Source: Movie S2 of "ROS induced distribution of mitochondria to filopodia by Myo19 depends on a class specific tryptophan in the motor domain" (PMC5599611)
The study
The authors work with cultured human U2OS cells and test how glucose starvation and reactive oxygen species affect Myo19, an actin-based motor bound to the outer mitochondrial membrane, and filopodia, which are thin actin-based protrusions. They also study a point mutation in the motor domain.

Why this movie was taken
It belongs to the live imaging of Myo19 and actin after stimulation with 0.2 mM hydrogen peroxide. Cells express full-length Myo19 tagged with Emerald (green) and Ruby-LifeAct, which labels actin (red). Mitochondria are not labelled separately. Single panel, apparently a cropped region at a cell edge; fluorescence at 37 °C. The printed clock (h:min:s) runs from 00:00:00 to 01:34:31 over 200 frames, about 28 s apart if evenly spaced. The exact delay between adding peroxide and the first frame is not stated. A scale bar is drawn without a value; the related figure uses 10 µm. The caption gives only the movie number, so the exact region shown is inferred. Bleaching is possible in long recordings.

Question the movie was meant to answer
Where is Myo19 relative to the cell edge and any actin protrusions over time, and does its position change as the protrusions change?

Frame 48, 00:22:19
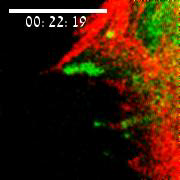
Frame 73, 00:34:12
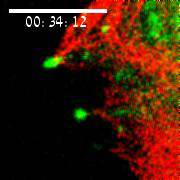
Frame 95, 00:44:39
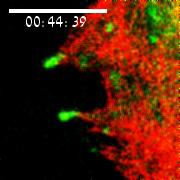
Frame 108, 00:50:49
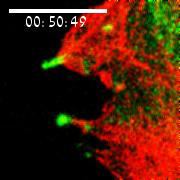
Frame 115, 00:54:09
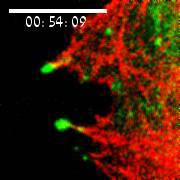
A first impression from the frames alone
One protrusion receives Myo19 in three successive loads, and the tip body absorbs each one. Frames: Myo19 spans the lower protrusion from base to tip at about 24 min (frame 52), and the end spot then swells. A second streak travels the shaft at about 39-44 min and is taken into the deposit. A small spot near the base joins the shaft after about 48 min, reaches the deposit as a tail by about 56 min and is absorbed by about 1:01. The second and third loads close on a tip that moves more slowly or barely moves, so growth of the protrusion alone cannot account for them. Known from other work: Myo19 sits on outer mitochondrial membranes and moves toward actin barbed ends. Inference: the filopodium acts as a one-way trap that collects mitochondrial fragments piece by piece, possibly with fusion at the tip. Cargo identity, motor and fusion are not shown.

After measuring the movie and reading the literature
Protrusion tips gain and lose motor-coated cargo piecemeal
In one peroxide-stressed human cell, a blob carrying the motor Myo19 at the end of one thin protrusion grew as further Myo19 travelled out to it, while blobs on two other protrusions of that cell split three times and sent part back, so tips there were not one-way traps.

Limits first: no mitochondrial marker, no motor-dead live movie, no fusion assay and one recording. Cargo, motor, joining and generality are untested.

The first reader saw one protrusion receive Myo19 in three loads. The arrivals are real. Green-only crops and kymographs show 3 of 3 tracks converging on the tip, at about frames 44-67, 82-100 and 103-130. They still slope toward the tip when its own movement is removed, so protrusion growth alone does not explain them. Loads 1 and 2 travel at about 16-18 nm/s, load 3 at about 4-5 nm/s.

Growth is resolved for 2 of 3. The first load is a pulsed stream of about ten minutes and raises fitted tip signal six-fold; load 2 adds 1.25-fold. Load 3 gives 1.07-fold, no more than quiet intervals give (1.07 and 1.11), and the disk sum shows no step. The tip is saturated from about frame 60, though threshold areas agree for load 2. Whole-field green fades. A neighbouring spot brightened between frames 44 and 53 but was nearly level during the steepest rise.

The one-way-trap interpretation fails as a rule for this cell. Movie S2 is a crop of S1. At the upper left of S1, two other protrusions split their tip bodies three times, two of the splits on the same protrusion. Each split leaves a remnant while the rest returns at 8.0, 8.1 and 8.9 nm/s: 9.2k gives 5.2k plus 5.2k, 5.4k gives 2.0k plus 4.0k, 8.3k gives 2.1k plus 6.7k. Sums run 6-12% over the start, so conservation is rough. The lower, loaded tip showed no loss; loading and splitting were not seen at the same tip.

My reading, about 65%, is reversible piecemeal exchange. Myo19 as outward driver is inferred from published motility and failure of motor-dead protein to reach tips; mitochondrial cargo rests on fixed-cell staining. Load 3 may be carried by the advancing edge, and a continuous tubule reeled in is not excluded.

The source shows this protrusion in Fig. 3a, coarsely, and return in Fig. 3b; serial loading and splitting are absent from the passages read. The companion paper models stall-and-burst motion, and Myo10 puncta grow, spawn new puncta and retract. This is a new case of a known kind, from one cell.

Deciding test: unsaturated, faster imaging of Myo19 with a photoactivatable matrix protein, counting arrivals and departures per tip in wild-type and W140V cells.

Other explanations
1. Advancing edge or zippering of protrusions carries material to the tip (about 15% for all loads, about 50% for load 3). For: the load-3 spot sits near the base and drifts with the advancing edge, and the red edge catches the tip in the same period. Against: loads 1 and 2 cross 35-45 px in 8-9 frames, faster than tip or edge.
2. One continuous tubule drawn out and reeled in, with fading stretches seen as streaks (about 20%). For: load 1 is a long stream joined to the cell; load 2 is linked to the tip by a faint line; the shaft never fully clears. Against: a dim gap at frames 46-50 and a discrete load-3 spot. Not excluded.
3. Focus, gain or display change (under 5%). Against: directional tracks, near-level neighbour during the steep rise, falling whole-field green. For: the neighbour did brighten between frames 44 and 53.
4. Myo19 clusters without mitochondria (about 25%, compatible with the kinematics). For: no mitochondrial label; authors discuss overexpression or saturation of mitochondria. Against: ATP5A with endogenous Myo19 at tips in fixed cells.
5. Permanent one-way trap with fusion (about 5% as a rule for this cell; for the lower tip alone, not excluded). Against: 3 splits on 2 other tips and Fig. 3b. For: 0 losses seen at the lower tip.

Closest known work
Nearest opened: PMC5599611 (source; passages and Fig. 3). Same protrusion, outward and return motion of Myo19. Left as new: that one tip is fed in separate episodes and that tip bodies split with part kept and part returning.
PMC5599584 (opened, passages): companion model of 'catch up' movement with stalls and bursts set by ATP/ADP. Same: intermittent motion. Differs: no serial loading or splitting in the passages read.
PMC9065997 (opened, passages): single Myo19 molecules move toward filopodial tips at about 0.2 um/s; mitochondria-rich particles move at about 56 nm/s on demembraned cells. Same direction; our bodies are slower (about 5-18 nm/s).
PMC11527427 (opened, passages): Myo10 puncta gain molecules during extension, new puncta emerge from existing ones, and puncta retract. Closest behaviour, different myosin; retracting puncta there are faster (110 nm/s).
PMC5651867, PMC5077179 (abstract openings only, not opened): Myo10 multi-cycle extension and delivery to tips.
The earlier report of Myo19 in starvation-induced filopodia, cited by these papers, was not returned by search and is unread.

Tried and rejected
Saturated disk sums as the only readout: clipped from about frame 60, so a clipped-Gaussian fit and threshold areas were added. Two scripts failed and were rerun. Automatic tracking of the load-3 spot failed after about frame 104; those points were dropped and the kymograph used. Registration gave shifts of up to about 12 px with inconsistent sign against a tip path of about 73 px; no fixed mark was available, so loads were judged in the tip frame. Speeds of the returning parts are in image coordinates and not drift-corrected. One-way trap tested and rejected as a rule for this cell. S1 and S3 rejected as independent repeats. Step growth at load 3: tested, not supported. The upper deposit in S2, which appears to move to its tip in the supplied stills, was not measured. An earlier wording of mine, 'three tip bodies split', is corrected: 3 splits, 2 protrusions.

